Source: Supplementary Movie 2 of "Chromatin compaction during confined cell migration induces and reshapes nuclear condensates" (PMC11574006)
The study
The authors let human breast cancer cells (MDA-MB-231) migrate towards serum through narrow gaps in a PDMS microfluidic device, and ask how deforming the nucleus affects chromatin and the protein bodies inside it.

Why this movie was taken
It follows one living cell at a gap between round PDMS pillars. The gaps are 2 µm wide and the channel is 5 µm tall. Green is H2B-mGFP (chromatin); magenta is most likely miRFP670-53BP1, a DNA repair protein, in a clone chosen for low expression and a diffuse signal before migration. Grey is transmitted light, showing the pillars. Single panel, live confocal imaging; the printed clock runs from 0 to 430 min, about 10 min per frame. Scale bar 5 µm.

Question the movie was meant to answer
Does the distribution of the magenta protein in the nucleus change as the cell moves through the gap, and if so when and where relative to chromatin?

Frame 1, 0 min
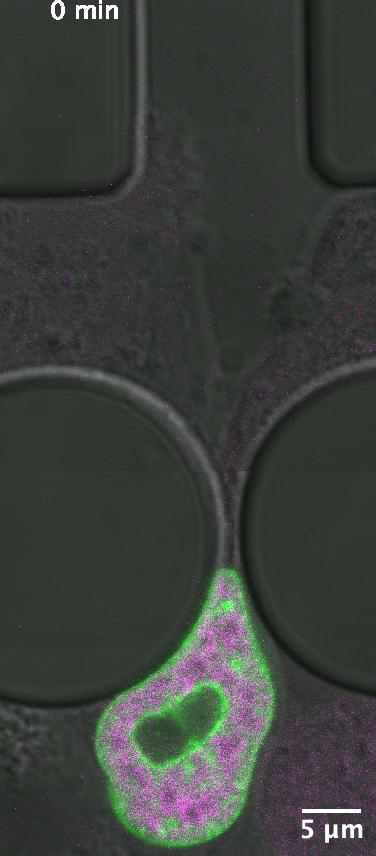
This breast cancer cell is being pulled towards serum by its actomyosin machinery, and its nucleus, the largest and stiffest organelle, limits passage through a gap of only 2 µm. The cytoplasm deforms easily and seems already to have threaded between the pillars, as thin, faintly labelled material fills the gap and spreads beyond it. The nucleus has followed only to the entrance: it is pear-shaped, about 23 µm long, with a tip narrowed to roughly the gap width and a broad rear still outside, so the front is already under load.

Inside, H2B marks dense chromatin lining the nuclear envelope, wrapping a large two-lobed nucleolus and forming a few compact clumps, the usual arrangement of heterochromatin. The presumed 53BP1 fills the nucleoplasm between them in a mottled pattern, is weak over the densest chromatin and nearly absent from the nucleolus. In other work 53BP1 gathers into foci at DNA double-strand breaks; I see no distinct foci here, so this is a diffuse baseline. The near-confinement of both markers to the nucleus suggests the envelope is intact.

The experiment asks whether squeezing redistributes this mobile protein. Local DNA damage, envelope rupture with leakage, and damage-independent condensation could each do so, and timing and position should help separate them.

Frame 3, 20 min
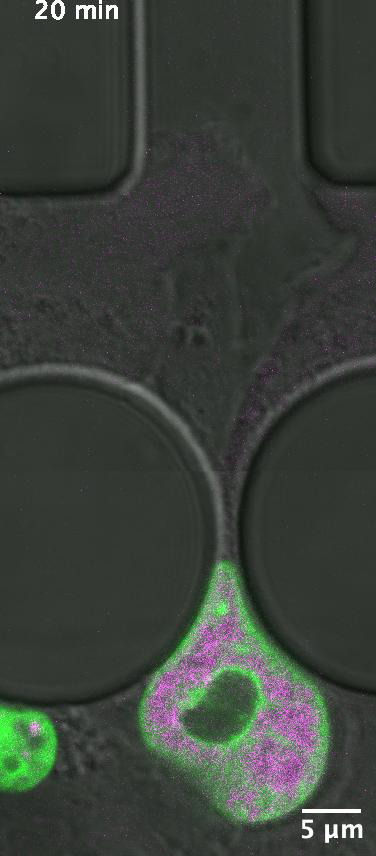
The nucleus is stalled at the entrance: its tip gains only about half a micrometre, nearly all in the first 10 minutes, while its rear moves about 2 µm closer and swings from beside one pillar to astride the gap. The whole nucleus therefore shortens and widens slightly, probably because forward pull or rear contraction is seating it against both pillars faster than the tip can deform. The nucleolus turns and changes from two lobes to one bean-shaped outline, so the interior is reorienting too, though part of this could be a different optical section, as the blurred rear edge suggests.

The presumed 53BP1 stays nuclear and diffuse, without clear foci or obvious leakage. It looks slightly weaker in the tip, around the same compact H2B clump, but the change is close to noise. Some faint material beyond the gap probably belongs to neighbouring cells rather than this cell's front, since its edges shift independently. A second nucleus arriving behind has much brighter H2B and a small magenta-rich spot, possibly a pre-existing focus.

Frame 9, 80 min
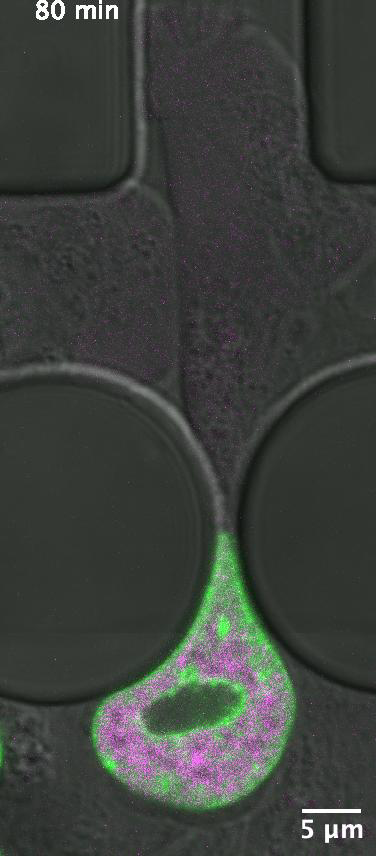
The nucleus backs off before it is drawn into the gap, which suggests force that builds and slips rather than a steady pull. Its tip retreats about 2 µm by 60 min, then advances nearly 4 µm in 10 minutes and about 1 µm more by 80 min. Its rear barely moves, so the nucleus stretches from roughly 20 to 23 µm, favouring pull from the front over a rear push. A protrusion beyond the gap lengthens over the same period; since it now narrows into the gap, it is probably this cell's front, contrary to my earlier assignment of some of that material to neighbours. The neighbouring nucleus crowds in at 50-60 min, when the facing side is flattened, but withdraws as the tip surges.

The compact H2B clump stays behind as the tip draws out. The presumed 53BP1 was already somewhat weak relative to H2B in the tip, and by 70-80 min this ratio has fallen to less than half that of the body, which stays mottled without clear foci. Exclusion by compacted chromatin is possible, but tip thinness could contribute. The nucleolus, now lying crosswise, remains in the wide rear.

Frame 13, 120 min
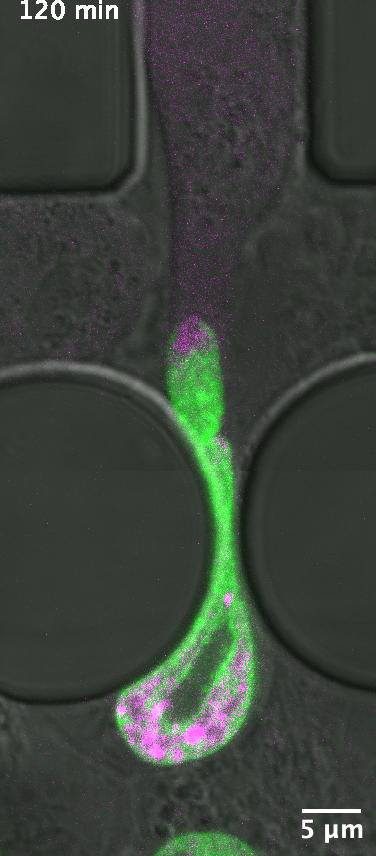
The nuclear envelope probably ruptures as the nucleus is forced through. By 90 min the tip has shot about 7 µm forward, ending in a bleb rich in presumed 53BP1 but poor in H2B, as if nucleoplasm were driven ahead of chromatin; two image halves are joined here, so the straight chromatin edge is unreliable. By 100 min the tip has stalled, chromatin fills the bleb, and the magenta signal just ahead has risen about fourfold since 80 min, which indicates that this protrusion belongs to this cell. The filled bleb is depleted of the protein up to a sharp border, which sits at a notch at 120 min, as if this part drained first. A new magenta cap at 120 min suggests renewed blebbing, perhaps after resealing.

The tip surges again, and the nucleus reaches about 38 µm while its rear moves less than 4 µm and narrows. The nucleolus turns lengthwise and stretches towards the gap.

The nucleus loses about a third of its magenta signal relative to H2B, yet in the rear lobe the mottled protein coarsens by 110 min, with one small spot ahead of the nucleolus, and forms several bright bodies by 120 min. The larger ones hold only about 5% less H2B than their surroundings. Forming mainly away from the tightest squeeze, and despite leakage, they fit condensation in a deformed nucleus, but breaks remain possible: 53BP1 bodies at DNA breaks are also liquid-like in other work (PMC13502265).

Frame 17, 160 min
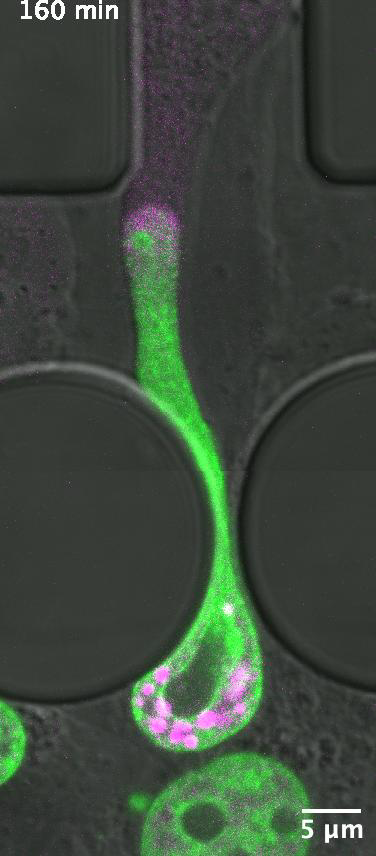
The cell pulls its nuclear front free of the gap while the rear stays anchored. The tip gains almost 10 µm, fastest at 140-150 min, but the rear slips back slightly and advances about 2 µm only in the last 10 minutes, so the nucleus stretches to about 46 µm. The following nucleus is within about 1 µm by 150 min, so a push is possible. The nucleolus stays in the rear and rounds up, probably because it resists entry.

By 130 min the presumed 53BP1 in the rear lobe has resolved into discrete bodies, which become rounder and better separated and persist to 160 min, while the signal between them dims by about a third. This suggests liquid-like condensation, though I cannot follow clear fusions. Some bodies sit in small gaps in the chromatin, but by 140-160 min they are on average no poorer in H2B than their surroundings, perhaps because chromatin lies above or below them. The emerging front has none. The small spot at the nucleolus's leading end sits on especially H2B-rich chromatin, so it may be a different structure, possibly a damage focus.

The front's protein-rich cap thins at 130 min and then enlarges, with signal still in the cytoplasm ahead, suggesting repeated blebbing; resealing remains unproven.

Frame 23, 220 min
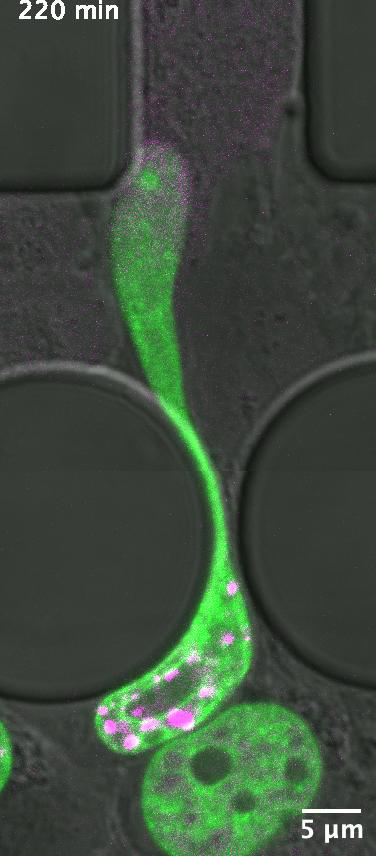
The nucleus is caught in a tug-of-war: the front pulls, slips and pulls again while the rear stays wedged. Its tip wavers until 190 min, recoils about 5 µm by 200 min, then surges more than 7 µm in the last 10 minutes. Meanwhile the following nucleus presses in twice, denting the rear lobe at 180 min, backing off at 190 min and denting it again at 210 min. By 220 min this lobe is thinner and bent sideways around the pillar, so crowding deforms it without visibly driving it through.

The presumed 53BP1 bodies persist in the rear, reshuffling as the lobe and nucleolus deform. A large oval body at 190 min looks like two touching bodies at 200-210 min and one oval again by 220 min; this could be fusion, consistent with liquid-like behaviour, or overlap of separate bodies as the lobe turns. The following nucleus stays diffuse, but it carries less than half of this cell's starting magenta signal and may simply be too dilute, so it is a weak control for squeezing. Small bodies now reach the neck, one apparently inside the gap at 210 min, but the front has none.

The front's protein-rich cap fades as H2B extends into the tip, so chromatin probably refills the bleb; signal ahead still leaves resealing unproven.

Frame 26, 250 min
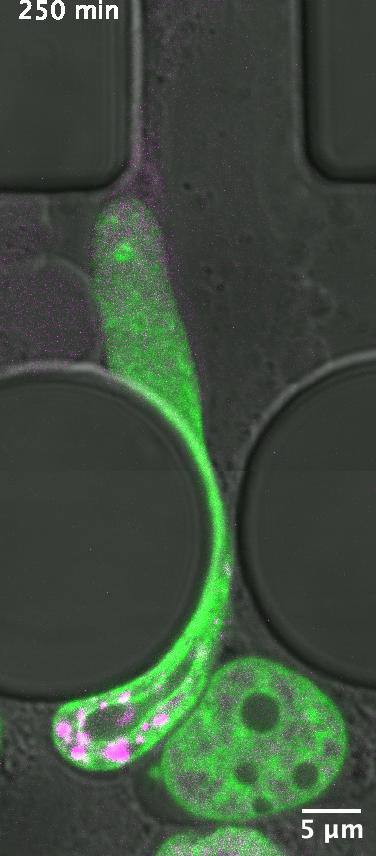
The front loses its grip and the nucleus slides back, so the tug-of-war now favours the rear. The tip first advances about 1.5 µm behind a new H2B-poor cap, probably another bleb, but by 240 min the compact H2B spot inside it has recoiled about 5 µm. Over the same period the faint magenta signal in the channel ahead shrinks to a thin strand, so the leading protrusion has probably withdrawn, removing the pull. The rear then slips about 3 µm further around the pillar, mostly in the last 10 minutes, as the following nucleus wedges in towards the gap; it now seems to push this rear lobe aside rather than through.

The presumed 53BP1 bodies persist in the rear despite the recoil. The large oval body stays single, so the apparent merger was more likely fusion than chance overlap, though it does not round up, perhaps because chromatin confines it. A small body advances about 2.5 µm into the neck, then becomes barely visible by 250 min; dissolution there is possible, but so is a focus shift. The front still has none.

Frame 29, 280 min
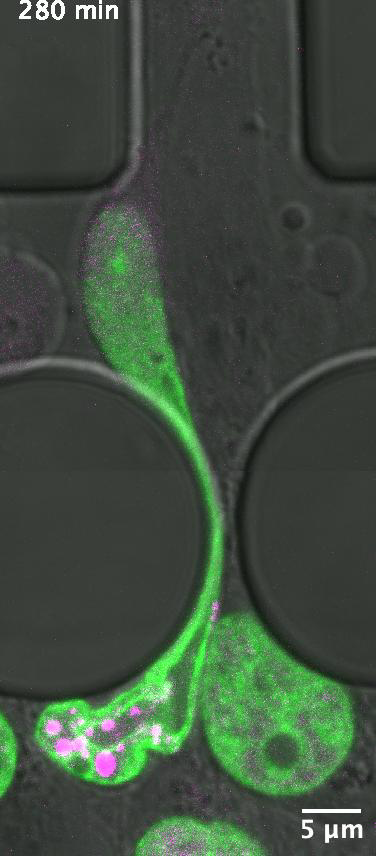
The front tries to pull again and fails, while the following cell takes over the gap entrance. Over 20 min the compact H2B spot in the front advances about 3 µm as the tip stretches along the channel wall, but by 280 min it has recoiled about 4 µm, so adhesion probably slipped again. The following nucleus then tapers towards the gap, gaining most of its nearly 4 µm in the last 10 minutes. The rear lobe, caught between these forces, crumples rather than entering. A dark, H2B-poor wedge opens towards the neck, probably the nucleolus being drawn forward, though an envelope fold is possible. From 260-270 min one or two small H2B-poor voids also emerge at the base of the front, perhaps the first nucleolar material to pass.

The largest presumed 53BP1 body becomes nearly round by 270 min as the lobe widens, revising my remark that it does not round up and favouring a liquid confined by chromatin. The small neck body persists and slides back about 3 µm by 280 min, so it probably had not dissolved. The front and the following nucleus still lack bodies, but both also carry much less of the protein than this nucleus did at the start.

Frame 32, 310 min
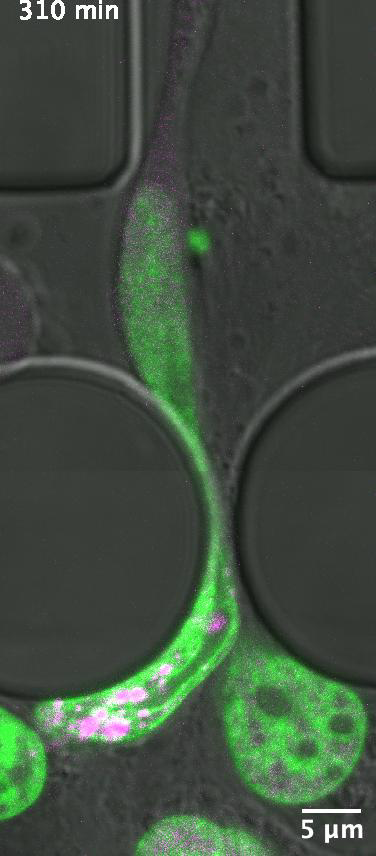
The cell regrips ahead and pulls its rear lobe towards the gap. By 290 min the magenta-labelled protrusion re-extends into the channel while the nuclear tip is still recoiling about 3 µm; the tip then surges 4-5 µm by 300 min and holds. Over the same 20 min the crumpled rear lobe tightens into a smooth crescent around the pillar, and dense chromatin broadens at the entrance although the rear end barely advances. The following nucleus backs off about 4 µm meanwhile, so its takeover of the entrance was temporary and front traction, not pushing, best explains this advance.

The presumed 53BP1 bodies lengthen or round up as the lobe deforms: the largest are round at 300 min and flattened along the lobe by 310 min, consistent with soft condensates confined by chromatin. One body persists at the neck; the front still has none. An H2B-bright fragment travels beside the front from 300 min, probably passing debris, though chromatin shed from this nucleus is possible.

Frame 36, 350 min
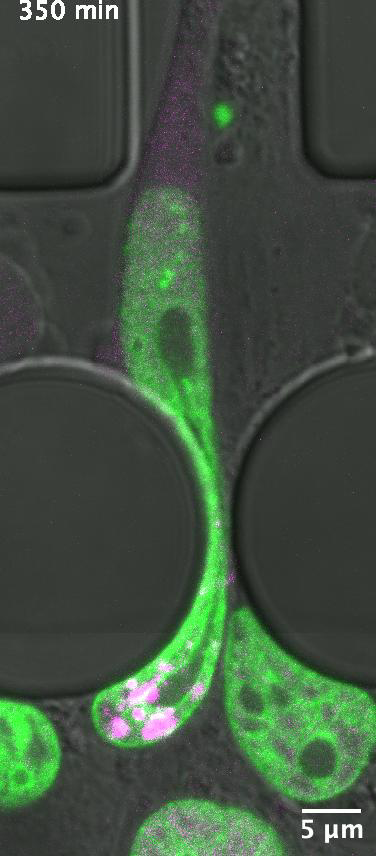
The nucleus transfers its bulk through the gap: the front lobe broadens while its tip surges about 2 µm by 330 min, recoils nearly 4 µm and ends where it began. The rear slips back at 330 min as the following nucleus wedges 4-5 µm further into the entrance. That nucleus then backs off about 1.5 µm while the rear advances about 5 µm, mostly in the last 10 minutes, so it does not push the rear through. Sustained front traction and recovery of the stretched nucleus probably drive this, though rear contraction could help. A larger oval void in both markers emerges in the front from 320 min, probably the nucleolus or part of it, supporting its forward drawing; a dark strand still runs through the rear.

The presumed 53BP1 bodies round up as the rear lobe widens at 320-330 min. Two separate bodies then touch at 340 min and form one large oval by 350 min, the clearest apparent fusion yet, as narrowing crowds them together. The front remains diffuse despite receiving material from the rear, so bodies may be blocked by the neck, dissolve there, or fail to form because the front holds less protein.

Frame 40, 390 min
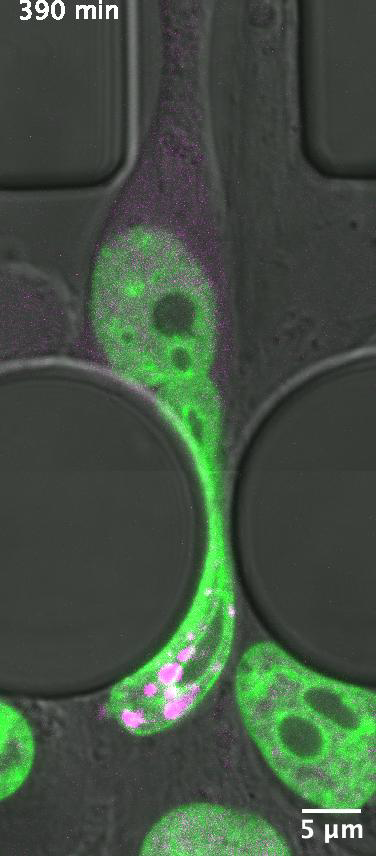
The front lobe relaxes and rounds up, while the rear makes little net progress. Its tip retreats about 4 µm by 380 min, fastest at first, then regains about 1 µm. The lobe widens from roughly 7 to 11 µm, so much of its broadening is shape recovery rather than new inflow. The nucleolus-like void rounds too, and a smaller H2B-rimmed void joins it by 390 min with another behind, perhaps nucleolar material passing in pieces. Cytoplasm broadens around the lobe as tension probably eases, and the following nucleus draws back, so neither cell drives the rear through.

The rear keeps its presumed 53BP1 bodies, but the large oval looks double at 370 min, so the fusion I called clearest may have been close contact or overlap. The relaxed front regains a mottled, body-free pattern, but it holds less than half of the original protein signal relative to H2B, so dilution could explain this as well as relaxed chromatin. A nucleus waiting further back, unsqueezed and with roughly two thirds of this cell's starting signal, is also diffuse, which better supports squeezing as the cause. Cytoplasmic signal persists, and a faint patch outside the rear at 390 min may be a new bleb or leak. The H2B fragment drifts away independently, supporting debris.

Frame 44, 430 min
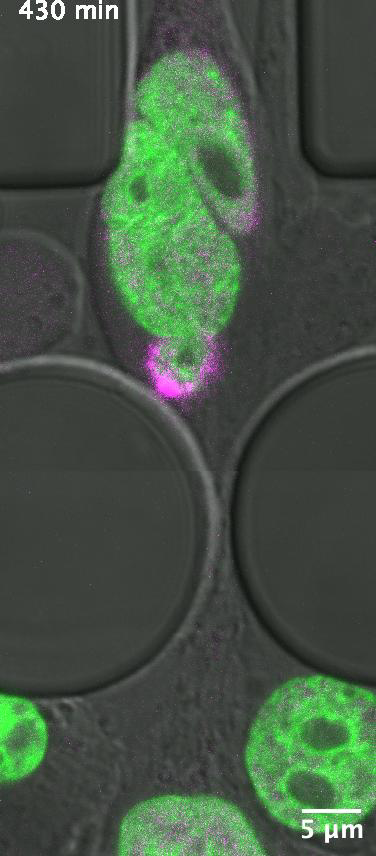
The cell finally frees its nucleus. Renewed front traction moves the tip about 15 µm, faster after 410 min, while the rear first slips back about 4 µm and the nucleus reaches roughly 54 µm. Between 420 and 430 min the rear springs about 30 µm through the gap and the nucleus shortens to about 29 µm, probably through elastic recoil, perhaps with rear contraction. The following nucleus does not advance, so it did not push. The freed nucleus is folded and grooved, suggesting excess envelope and incomplete shape recovery.

Before release, the rear end pinches into a bud, and presumed 53BP1 bodies shift to its margin; by 410-420 min about a third of their area lies beyond the H2B edge, supporting the suspected rear bleb or rupture. After passage the main nucleus is diffuse and mottled, and concentrated signal remains only around this small trailing bud. The bud's cap holds about as much concentrated signal as the bodies did at 420 min, so their protein was probably carried out into it rather than dissolved back among the chromatin. The main nucleus also keeps only about half of its original protein signal relative to H2B or less, so its diffuse state may partly reflect dilution. The apparent reversal therefore does not settle whether compression or damage caused the bodies.

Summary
This breast cancer cell migrates through a 2 µm gap, apparently led by its protrusion, and its large nucleus limits passage. The nuclear tip waited at the entrance, retreated by 60 min, then surged; by 90 min it ended in an H2B-poor bleb. Magenta signal ahead rose about fourfold by 100 min, and between 80 and 160 min the nucleus lost about a third of its magenta signal, so the envelope probably ruptured. While the rear stayed wedged, the front pulled, slipped and regripped, leaving the nucleus as two lobes joined by a thin, chromatin-dense neck. The rear lobe coarsened by 110 min and held distinct presumed 53BP1 bodies from 120-130 min. Following nuclei dented and bent it without visibly driving it through. The front received chromatin and probably nucleolar material, and rounded by 390 min. After the nucleus stretched to about 54 µm, its rear sprang through between 420 and 430 min, probably by elastic recoil. The freed nucleus was grooved and mottled, with concentrated magenta signal around a trailing bud.

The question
Yes, the magenta protein redistributes. It is diffuse at 0 min, coarsens by 110 min and forms bodies in the rear lobe by 120 min. Some occupy gaps in the chromatin, but on average they are only slightly poorer in H2B than their surroundings at first and no poorer later. They persist to 420 min, while the neck is mostly depleted and the front lacks bodies. By 410-420 min some bulge beyond the H2B edge, and at 430 min the trailing bud holds about as much concentrated signal as the bodies did, so they were probably expelled rather than dissolved. The movie answers when and where for this cell, but not why. An unsqueezed neighbour with roughly two thirds of the starting signal stays diffuse, which supports squeezing, but damage is not excluded: 53BP1 bodies at DNA breaks are also liquid-like (PMC13502265). No fusion is certain, and the marker's identity remains inferred.

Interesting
First, bodies form in the rear although the front is also deformed. The front holds less than half of the original protein signal relative to H2B, so leakage may keep it below a condensation threshold; the neck may also block exchange. The asymmetry is clear, the cause uncertain. Photoactivating the protein in one lobe, with an envelope-rupture reporter, would test both.

Second, the nucleolus stays behind while chromatin threads through; small voids appear ahead from 260-270 min and a large one from 320 min. It may limit passage and cross in pieces. I am moderately sure of the delay, less of fragmentation, because voids can shift with focus. A nucleolar marker in volume imaging, plus nucleolar disruption, would test this.

Third, the trailing bud, which began to pinch off before release, has an H2B rim and a magenta cap beyond the chromatin. It could be a ruptured bleb or a forming micronucleus that traps the bodies' protein. The bud is clear, its fate unknown. Longer imaging with lamin, cGAS and γH2AX markers would distinguish rupture, micronucleus formation and DNA damage.

